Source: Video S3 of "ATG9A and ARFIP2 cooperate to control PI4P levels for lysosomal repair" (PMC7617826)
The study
The authors use cultured cells to test how the membrane-trafficking proteins ATG9A and ARFIP2 take part in the response to lysosome damage, mostly caused with the drug LLOMe. ARFIP2 binds the lipid PI4P and had been described as a Golgi-resident protein.

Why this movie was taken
It accompanies Figure 3A and examines where ARFIP2 is found in living cells. Human HEK293A cells lacking their own ARFIP2 (CRISPR knockout) were transiently transfected with GFP-tagged ARFIP2 (green) and RFP-tagged LAMP1 (magenta), which marks the membranes of late endosomes and lysosomes. No drug treatment is stated for this movie. It is a single two-colour panel, a small magnified region, probably taken on an Airyscan confocal microscope. The printed clock runs from 00:00 to 00:05; its units are not stated, but are probably minutes:seconds. Scale bar 1 µm, as given for the matching figure.

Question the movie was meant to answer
Where is the ARFIP2 signal relative to LAMP1-marked membranes, and how does this change over time?

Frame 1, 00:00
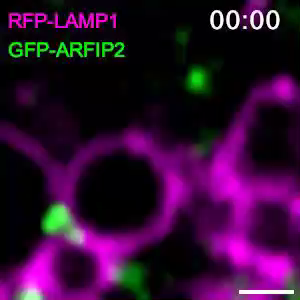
The late endosomes and lysosomes here are packed closely together, and ARFIP2 sits beside them in discrete spots instead of coating them. LAMP1, a heavily glycosylated protein of their limiting membrane, outlines dark lumens; the most complete ring is about 2 µm across, large for a lysosome, perhaps partly because LAMP1 is overexpressed. Its brighter patches could be small attached lysosomes, membrane folds or contacts where two membranes overlap.

ARFIP2 is a cytosolic BAR-domain protein that, in other work, binds curved, PI4P-containing membrane and small GTPases such as ARL1 at the trans-Golgi, and is also found on ATG9A vesicles. Its compact spots are therefore probably small vesicles or tubule fragments carrying many copies, although no Golgi or ATG9A marker is present to identify them. The experiment asks whether such carriers visit lysosomes, where PI4P helps direct the response to damage.

At this moment the brightest ARFIP2 structure lies in the crevice where several LAMP1 membranes meet, with a smaller part overlapping LAMP1. Others abut or overlap membranes nearby, while one lies free in the cytoplasm. With no stated damage, this suggests some ARFIP2 is already near lysosomes, but a single frame cannot separate docking from chance passage, and overlap at this resolution does not prove fusion.

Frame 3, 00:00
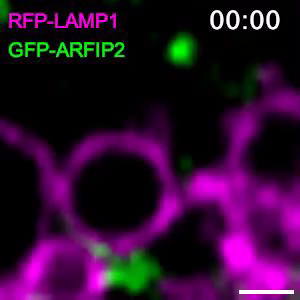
The ARFIP2 carriers are very mobile, while the large lysosome they border stays in place. The bright ARFIP2 structure has left the crevice where three LAMP1 membranes met. A thin ARFIP2 strand now runs between the large lysosome and the smaller one below it, toward an ARFIP2 cluster that has become larger and lobed, gaining roughly as much signal as the crevice lost. The simplest reading is that the carrier slid or stretched along the groove, as a tubule could, and reached the neighbouring spot about 1.5 µm away. Loss of one carrier from focus and arrival of another would look similar, and clustering does not prove fusion.

If the clock reads minutes:seconds, this took about 0.6 s, fast enough to suggest motor-driven transport if it was one carrier, though no microtubules are labelled. The free carrier, if it is the same one, moved about 0.6 µm farther from the lysosomes, and a bright ARFIP2 spot overlapping LAMP1 on the outer side of the small lysosome has faded, so proximity is not permanent. Neighbouring LAMP1 membranes also shifted and changed shape, but the lysosomal rims remain without an even ARFIP2 coat.

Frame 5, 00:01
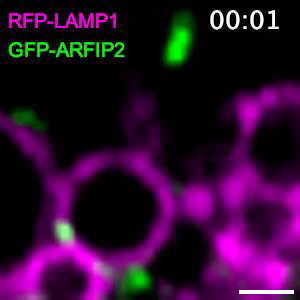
ARFIP2 is again concentrated in the crevice where three LAMP1 membranes meet, now as a compact spot overlapping LAMP1, so this junction seems to be revisited or retained rather than passed once by chance. The strand along the groove has largely gone, leaving a small overlapping spot, and the lobed cluster at its far end has shrunk. A tubule pulling back or breaking up, with part of its ARFIP2 returning to the crevice, would explain this; so would a new carrier, or the original one drifting out of focus and back.

Another ARFIP2 structure now abuts the rim of the neighbouring lysosome, so contact is not limited to one site. The free carrier has lengthened to about 1 µm, perhaps a tubule stretching or turning into the focal plane, although movement during the scan could also elongate it. The large lysosome has itself shifted about 0.3 µm, so it is not fixed in place. ARFIP2 still contacts lysosomes locally, without coating them.

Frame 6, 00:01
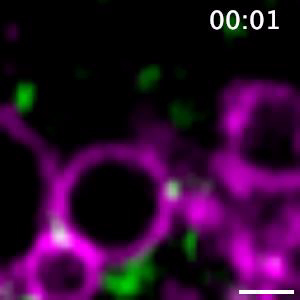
ARFIP2 now contacts the large lysosome at three places at once, and the contacts behave differently. The crevice spot has stayed within about 0.1 µm of its last position, still overlapping LAMP1, which favours retention there, perhaps by tethering or simply by trapping between closely packed membranes. On the opposite rim, where a faint trace was visible before, a bright ARFIP2 spot has appeared between the large lysosome and a small LAMP1-positive body. A carrier arriving from another focal plane or ARFIP2 gathering on membrane already there would both fit. The lobed cluster has enlarged again and spread along the lower rim, so its size fluctuates.

The long free carrier is gone from its place. Dimmer ARFIP2 spots lie about 0.8 and 1.3 µm away, closer to the lysosomes, and another about 1 µm to one side, still well out in the cytoplasm, so the carrier cannot be said to have moved toward the lysosomes. It may have broken up or moved to any of these places, but the gap between frames also allows it to have left focus while others entered. The carrier beside the neighbouring lysosome has moved about 0.4 µm, so that contact looks looser.

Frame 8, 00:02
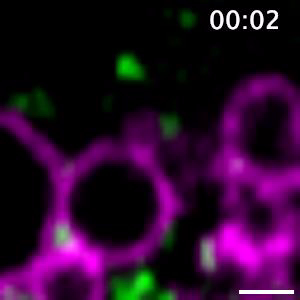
ARFIP2's contacts with lysosomes differ in lifetime: the crevice spot persists for a third consecutive frame within about 0.1 µm, strengthening the case for retention there, while the opposite-rim contact is already lost from its place. The small LAMP1-positive body beside that contact has also gone, and the rim now bulges slightly there. It may have detached, moved into the bright LAMP1 cluster nearby or left focus. ARFIP2 and the LAMP1 body vanishing together would fit a brief meeting of membranes, or both leaving the focal plane. A faint ARFIP2 streak now lies against the same rim about 0.8 µm lower, so some ARFIP2 might instead have slid along the membrane.

Next to the LAMP1 cluster, an elongated ARFIP2 carrier about 0.6 µm long now carries LAMP1 signal along most of its length, though it looks separate from the cluster. ARFIP2 could be on a small LAMP1-positive vesicle or tubule, or two carriers could lie closer than the microscope resolves. If it is the ARFIP2-only carrier seen nearby before, it moved about 0.4 µm.

Faint ARFIP2 also appears on the right-hand lysosome and at the upper junction, while the lobed cluster has drawn away from the lower rim.

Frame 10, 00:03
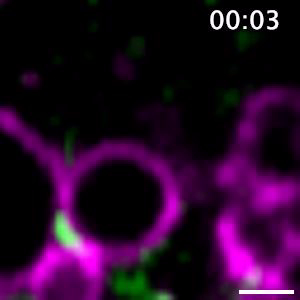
ARFIP2 now accumulates more strongly in the crevice, its most durable lysosomal contact. The spot has brightened and stretched into a curved band about 0.75 µm long, following the groove between the large lysosome and its neighbours and partly overlapping LAMP1. A retained carrier could be elongating, other carriers joining it, or more ARFIP2 binding the membrane; a tubule tilting into focus would look similar. The curve probably reflects the confined groove, and does not show that ARFIP2's BAR domain is bending membrane.

At the upper junction, the faint spot is replaced by a thin strand about 0.6 µm long pointing into the cytoplasm, perhaps a tubule arriving or leaving.

Other associations turn over. The LAMP1-positive carrier beside the bright cluster is gone, while ARFIP2 overlaps that cluster about 0.9 µm away; it may have docked there, but identity is uncertain. The right-hand lysosome has lost its ARFIP2 spot and shifted, and the lobed cluster has dimmed, with small ARFIP2 spots along the nearby rim.

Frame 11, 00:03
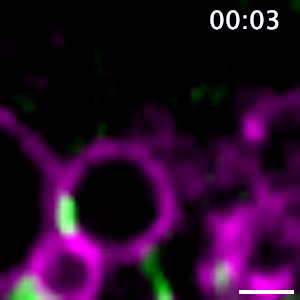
ARFIP2 stays at the junction between the packed lysosomes, but its carrier slides rather than being fixed at one point. The band has straightened, keeping a length of about 0.7 µm, and has moved roughly 0.3 µm out of the three-way crevice into the contact between the large lysosome and its left neighbour. This looks like a short tubule or elongated vesicle held between two membranes. Its ARFIP2-only edge facing the lumen does not show entry, since movement between channel acquisitions could offset the signals.

Below the large lysosome, the lobed cluster has given way to a strand at least 0.9 µm long, with one end overlapping the rim. A tubule could have stretched out from the cluster while touching the lysosome, or come into focus. A bright ARFIP2 structure also appears against the small lower lysosome, where signal was faint.

ARFIP2 still overlaps the right-hand LAMP1 cluster despite a shift of about 0.6 µm as those membranes rearranged, so it may be attached and carried along. The upper-junction strand has gone, leaving faint spots.

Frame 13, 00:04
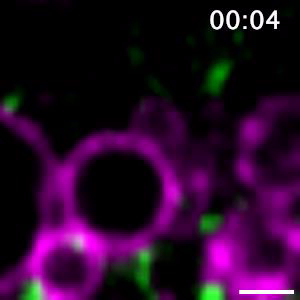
ARFIP2 has lost most of its longest-lived lysosomal contact. The bright carrier is gone from between the large lysosome and its left neighbour, leaving a LAMP1-overlapping spot with about a fifth of the signal roughly 0.6 µm away, where the large and small lower lysosomes meet. The carrier may have slid back through the crevice and shed ARFIP2, or left focus. The junction is not empty, but its hold on the bulk of the carrier was temporary. The lumen stays dark, giving no sign that ARFIP2 entered it.

The two LAMP1 membranes now show a narrow gap where the carrier sat, as the large lysosome shifted about 0.15 µm. LAMP1 showed no such dip before, so the rims may have parted and released the carrier, unless LAMP1 on the carrier itself had filled the gap.

On the outer side of the small lower lysosome, the bright ARFIP2 structure that arrived in the previous frame keeps its place within about 0.1 µm, though it is smaller. The strand below still touches the large lysosome's rim, favouring a tethered tubule. ARFIP2 now also abuts the left neighbour and the upper edge of the right-hand LAMP1 cluster. A bright spot lower on that cluster may be the overlapping one seen before, now about 0.4 µm away and less overlapped, while an elongated carrier lies free in the cytoplasm. Some contacts thus turn over while others persist, without ARFIP2 coating lysosomes.

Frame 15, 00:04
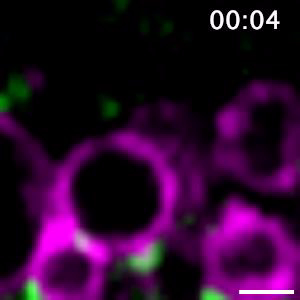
ARFIP2 below the large lysosome now lies along its rim instead of pointing away from it. The narrow strand of the last frame, about 0.7-0.8 µm long, is replaced by a thicker structure of similar length, with LAMP1 overlapping much of it. A tethered tubule that swung or folded against the membrane would explain this better than simple shortening, as would a different carrier in the same place. The overlap fits contact at this moment but does not show fusion.

The dim spot where the large and small lower lysosomes meet has stayed within about 0.1 µm with its peak brightness unchanged, and the bright spot on the outer side of the small lysosome holds its place for a third frame. Beside the dim spot, LAMP1 has brightened sharply and filled the three-way crevice, closing the gap seen before. A small LAMP1-positive body moving in or membranes pressing together would do this, yet ARFIP2 has not increased with it.

The right-hand LAMP1 cluster now resolves into a ring clearly separated from the lysosome above it, probably through movement or a change of focal plane. ARFIP2 has left its upper edge except for faint traces, while a bright spot persists lower down. The free carrier has also gone; another spot near the large lysosome's upper rim, about 2 µm away, cannot be securely matched to it.

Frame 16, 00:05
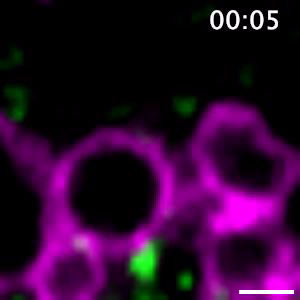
Two lysosomes on the right have come together, but ARFIP2 does not gather where they meet. The upper one changed shape and shifted about 0.4 µm toward the large lysosome, closing the gap to the lower ring. The LAMP1 patch that capped the lower ring has become much broader and more intense and now fills the contact, probably overlapping membranes or small lysosomes caught between them. The lumens stay separate, so this looks like apposition, not fusion. A contact this new cannot show whether close packing is enough to hold ARFIP2, because carriers may not have had time to arrive. The LAMP1 filling the three-way crevice on the other side has meanwhile faded, so such patches can be brief.

ARFIP2's established contacts now diverge. The bright spot on the outer side of the small lower lysosome, steady over the last three frames, has disappeared, either released or moved out of view. The spot where the large and small lysosomes meet stays within about 0.1 µm but has lost about half its signal. The carrier below the large lysosome is brighter and extends away from the rim, with LAMP1 overlap now confined mainly to its attached end, which fits a carrier tethered at one end.

A new free ARFIP2 spot lies about 0.5 µm from where a bright one abutted the lower right lysosome; it may have detached, leaving a fainter overlapping spot.

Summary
ARFIP2, a cytosolic BAR-domain protein known from other work to bind PI4P-containing membranes and ride on ATG9A vesicles (PMC6504893), concentrates here on small mobile carriers that repeatedly lie against lysosomes. They are probably vesicles or short tubules, but no Golgi or ATG9A marker identifies them; in two other movies of this study, ATG9A forms similar spots at LAMP1 rims. At 00:00 ARFIP2 occupies a crevice between packed LAMP1-positive membranes, while another carrier lies free. From 00:01 to 00:03 the crevice signal overlaps LAMP1, then elongates along the groove and slides between two lysosomes. At 00:04 about a fifth remains, displaced, and it halves again by 00:05. A bright contact on the outer side of the small lower lysosome holds from 00:03 to 00:04, then vanishes. Carrier signal below the large lysosome recurs throughout, changing between lobed, stretched and compact forms, and meets the rim at 00:05. The lysosomes also shift, deform and press together, yet their lumens stay dark of ARFIP2 and separate. Local, reversible tethering would explain this, although crowding and carriers passing through the focal plane account for some appearances and losses.

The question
ARFIP2 lies mainly in discrete structures beside lysosomes, partly overlapping LAMP1, with others free in the cytoplasm. On average about 40% of its clear signal overlaps LAMP1 and about 60% lies within 0.2 µm of it. Contacts form and disperse, some within one image (about 0.6 s if the clock reads minutes:seconds), others lasting several. ARFIP2 neither coats lysosomes nor accumulates on them progressively. The movie answers clearly that ARFIP2 carriers come close to lysosomes, but not whether they prefer them: sliding the LAMP1 image sideways gives nearly the same overlap and proximity, because lysosomes crowd the region where most ARFIP2 lies. Prolonged stays at fixed places are better evidence for docking, but rest on few examples. The movie cannot show fusion, carrier identity, dependence on PI4P or a response to damage. One small field, ten distinct images, overexpression and single-plane views limit generality.

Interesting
1. ARFIP2 lingers at some lysosome junctions, while none is seen at the newly formed, LAMP1-rich contact at 00:05. Particular contacts might provide PI4P or a tether, crowding might trap carriers, or the new contact may be too young. Confidence is low. Compare dwell times with randomized tracks, image a PI4P probe, and test a PI4P-binding mutant; the amphipathic-helix change W99A abolishes ARFIP2 binding to PI4P-containing Golgi membranes (PMC6504893).

2. The carrier below the large lysosome stays near its rim while changing shape and orientation, suggesting a tubule tethered at one end. Confidence is moderate for prolonged proximity and low for tethering. Fast volumetric imaging with ATG9A and trans-Golgi markers, followed by correlative electron microscopy, could identify it; microtubule depolymerization would test whether its movement needs tracks.

3. The large lysosome is about 2 µm across. RFP-LAMP1 overexpression, or incomplete rescue of ARFIP2 loss, might enlarge lysosomes. The size is clear but the cause unknown. Measure endogenous LAMP1-positive organelles in wild-type, knockout and rescued cells, with and without RFP-LAMP1.

